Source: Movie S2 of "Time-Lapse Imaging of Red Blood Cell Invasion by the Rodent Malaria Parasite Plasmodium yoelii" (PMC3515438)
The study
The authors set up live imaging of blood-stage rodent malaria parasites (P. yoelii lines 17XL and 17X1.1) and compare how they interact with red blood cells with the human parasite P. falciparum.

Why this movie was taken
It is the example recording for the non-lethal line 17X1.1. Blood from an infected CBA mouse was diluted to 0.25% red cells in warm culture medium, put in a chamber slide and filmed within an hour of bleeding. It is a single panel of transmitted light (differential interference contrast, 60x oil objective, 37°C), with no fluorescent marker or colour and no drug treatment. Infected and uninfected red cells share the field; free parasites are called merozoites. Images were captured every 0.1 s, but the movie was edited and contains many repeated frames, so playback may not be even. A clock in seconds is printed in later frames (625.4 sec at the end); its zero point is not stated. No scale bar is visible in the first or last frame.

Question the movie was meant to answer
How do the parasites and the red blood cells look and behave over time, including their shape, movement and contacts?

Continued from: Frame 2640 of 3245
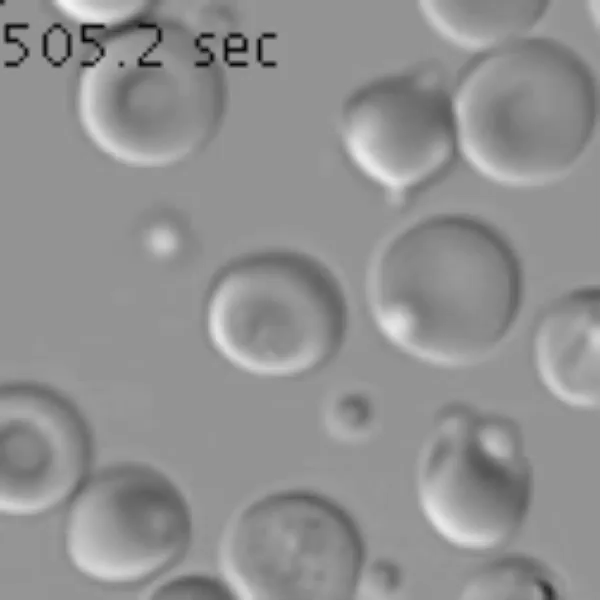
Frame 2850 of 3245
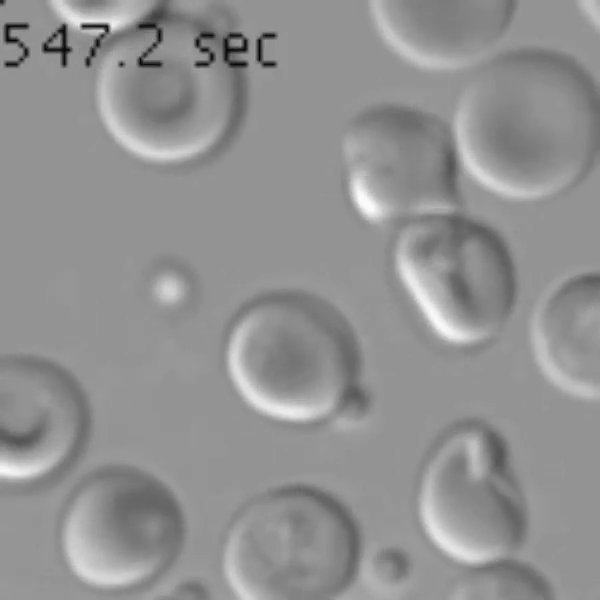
A third merozoite has probably invaded, this time in the large red cell beneath the second host, and this is the clearest candidate yet. It is the same body that crossed that cell's face earlier: it sits at the rim from about 506 to 512 s, swings onto the original neighbour, whose rim is briefly notched at 519.6 s, and bridges both cells by 523 to 526 s. At 528.0 s it is back on the large cell's rim, and by 531.6 to 532.8 s a round, sharply bordered body lies inside the outline. That inward step takes about 4 s, faster than the 10 s of the first two candidates and of *P. falciparum* (PMC4344246), so sliding over the face is not excluded. The host, smooth during the earlier crossing, now folds around the body by 536.4 s and stays narrowed to 547.2 s. This contrast favours entry, though tilting contributes. If this parasite came from the same schizont, it stayed competent for nearly nine minutes.

The second host loses its stub by about 530 s, becomes blunt and meets the new host, so its points were reversible. The first host stays folded, its oval body now less distinct. Another merozoite rebinds the original neighbour by about 538 s without entering.

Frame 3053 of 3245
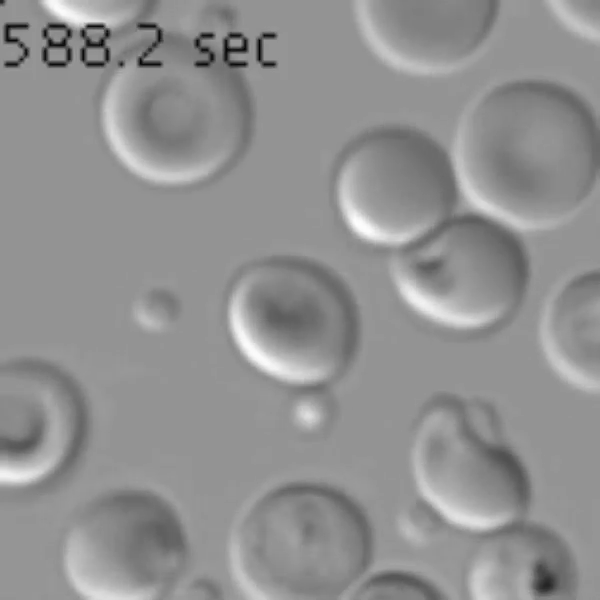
The third candidate host recovers while keeping its parasite, which strengthens the case for invasion. Its fold opens by 553.2 s and the cell is nearly round by 560.4 s, with a distinct round body holding the same place near the rim through 573.6 s. By 581.0 s that body gives way to a dark, irregular curl. The young parasite may be changing shape, as the first candidate's seemed to, though a new membrane crease or a focus shift could look the same.

The second host briefly sharpens again, with a small knob at one corner at 567.6 s, then becomes a smooth sphere by about 576 to 581 s. Its collapse therefore reversed within about 190 s, sooner than the 5 to 10 minutes that *P. falciparum* crenation lasts (PMC4344246), and no parasite is distinct inside.

The first host becomes kidney-shaped, and its oval body now sits largely outside the concave edge. This shifts the balance toward a merozoite held in a pocket, or a bulging parasite, rather than settled entry.

The original neighbour's merozoite holds its rim for about 40 s, twice as long as the earlier firm bond, but comes off by about 581 to 583 s and lies free at 588.2 s. Long adhesion again ended without a committed junction.

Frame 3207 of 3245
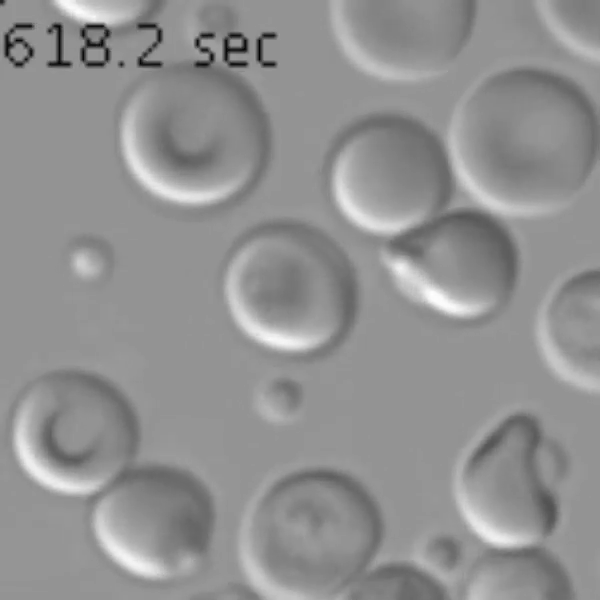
The third candidate host distorts again, and the timing fits a delayed response to entry. Its dark curl lies at the rim facing the second host at 588.2 s. The membrane creases and draws to a point there from about 597.8 s, and by 618.2 s the cell is teardrop-shaped with a bright ridge along one side. This starts roughly 65 s after the apparent entry, close to the first host's delay, so a membrane-skeleton response to ion or water changes is plausible. Adhesion to the second host could also pull out the tip, and no round parasite is now distinct. The second host itself stays smooth and spherical.

The first host sharpens from a kidney into a nearly triangular form, its oval body still held in the concave edge and mostly outside, favouring persistent attachment or arrested entry. A second merozoite rests against its opposite side from about 589 to 612 s, then separates, another contact without entry.

The merozoite that left the original neighbour stays free just below it, without binding again. The small rounded cell meets a cup-shaped cell while keeping its rim-side spot.

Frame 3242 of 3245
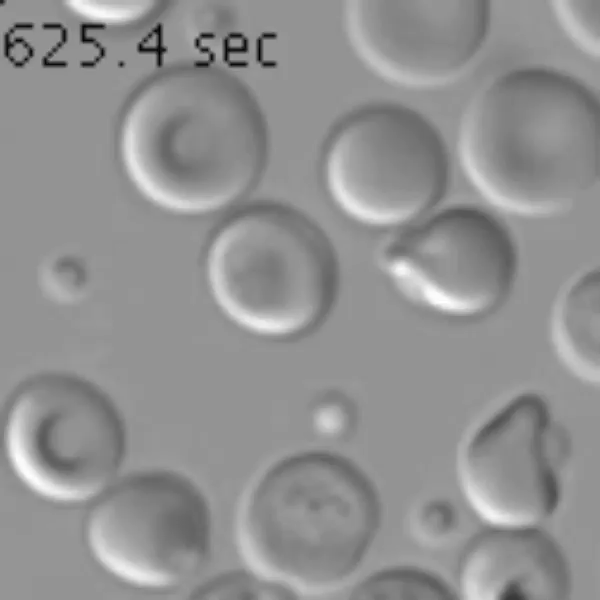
The system ends with invasion unresolved: no new entry occurs in these last seven seconds, and at least three probable merozoites remain free more than ten minutes into the clock. One drifts toward the granular infected cell, comes close to its upper rim by 624.2 s, then moves off without visible attachment. Its switch from dark to bright probably reflects a change in height, not in the parasite.

The third host stays teardrop-shaped. Its tip persists as a small knob while the second host shifts slightly away, which favours a lasting membrane-skeleton strain over pulling by adhesion, though a thin tether cannot be excluded. The first host remains triangular with the oval body in its concave edge, so arrested entry or persistent attachment still fits best.

The granular cell keeps its dark internal structure and shows no egress. The cell below the first host turns its compact dark haemozoin back into view; it is probably the separate pigmented cell seen earlier, and it too stays intact. Across the recording, adhesion was common and reversible, and probable entry was rare.

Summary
In the known cycle, a schizont releases merozoites that must attach to a red cell, reorient, form a tight junction and enter by an actin-myosin motor. Here a mature, pigmented schizont ruptured by 0.8 s. Its merozoites stayed loosely clustered, then separated, with about seven free by 63.2 s; many looked oval at first and round later. Much of their movement was probably passive, since the inert haemozoin also drifted between cells, but two crossed a red cell's face, which could be gliding.

For nearly four minutes, contacts formed and broke without confirmed entry. Three red cells then became invasion candidates, at about 235–245 s, 282–292 s and 528–532 s, as a parasite passed from the rim to inside the outline. Each host distorted within seconds. The first stayed folded around a round body that repeatedly bulged out and ended mostly outside its concave edge, so entry may have arrested. The second collapsed around 391–416 s but was spherical by about 576–581 s. The third folded, rounded up, then became teardrop-shaped by 618.2 s. Some merozoites were still free at 625.4 s.

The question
The movie partly answers the question. It clearly shows free merozoites that are small, often round and repeatedly in reversible contact with red cells, whereas most uncontacted red cells remain smooth discs or cups (frames 435–1086). Contacts lasting 20 to 40 s ended without entry, on the second upper cell, the first upper cell and twice on the original neighbour, whose rim was once drawn out (frames 577–679, 925–1093, 2299–2407, 2803–3019). Candidate hosts deform strongly and sometimes recover (frames 1339–1821, 2071–3242).

Entry itself is not proved here: transmitted light cannot reliably separate a parasite inside a cell from one on its face, and parasites leave focus. The authors' longer recording of this field (Movie S4), titled as lysis after invasion, shows the second and third hosts losing their contents at about 670 s and 1,175–1,180 s, each with a small round body at the membrane's edge. That supports a parasite in both, but also suggests these infections failed. One recording per line cannot establish how this line differs from 17XL or *P. falciparum*.

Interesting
Delayed, reversible host collapse. The second host became angular about 100 s after apparent entry and spherical by about 576–581 s. In the 17XL recording (Movie S1) a contacted cell follows the same order: folding around a body, rounding up, then growing points about 75 s after the first fold, and recovering. The repeat makes tilting or pulling by neighbours less likely as the whole cause. Membrane lipids from the parasite, or calcium, ion and water changes, could act on the host membrane. In *P. falciparum*, crenation follows within 20–60 s, lasts 5–10 minutes and can occur without entry (PMC4344246). I am fairly sure of the shape change, unsure of its cause. Calcium imaging with a labelled host membrane, with and without calcium chelation, would test it.

Late competence. If the third candidate's parasite came from this schizont, it remained able to invade for nearly nine minutes, although merozoites are thought to lose competence within minutes (PMC13212327). It had crossed the same host's face and touched another cell about 20 s before. Confidence is low, because parentage and entry are both inferred. Fluorescent merozoites tracked in three dimensions from a single rupture would test both.

Unproductive or arrested contact. The original neighbour repeatedly bound and lost merozoites, while the first host ended deformed with a body mostly outside it. Host maturity, receptors or failed junction formation could explain these outcomes. Failed adhesion is clear; arrest is only plausible. Reticulocyte markers, junction labelling and inside-outside parasite staining could distinguish them.

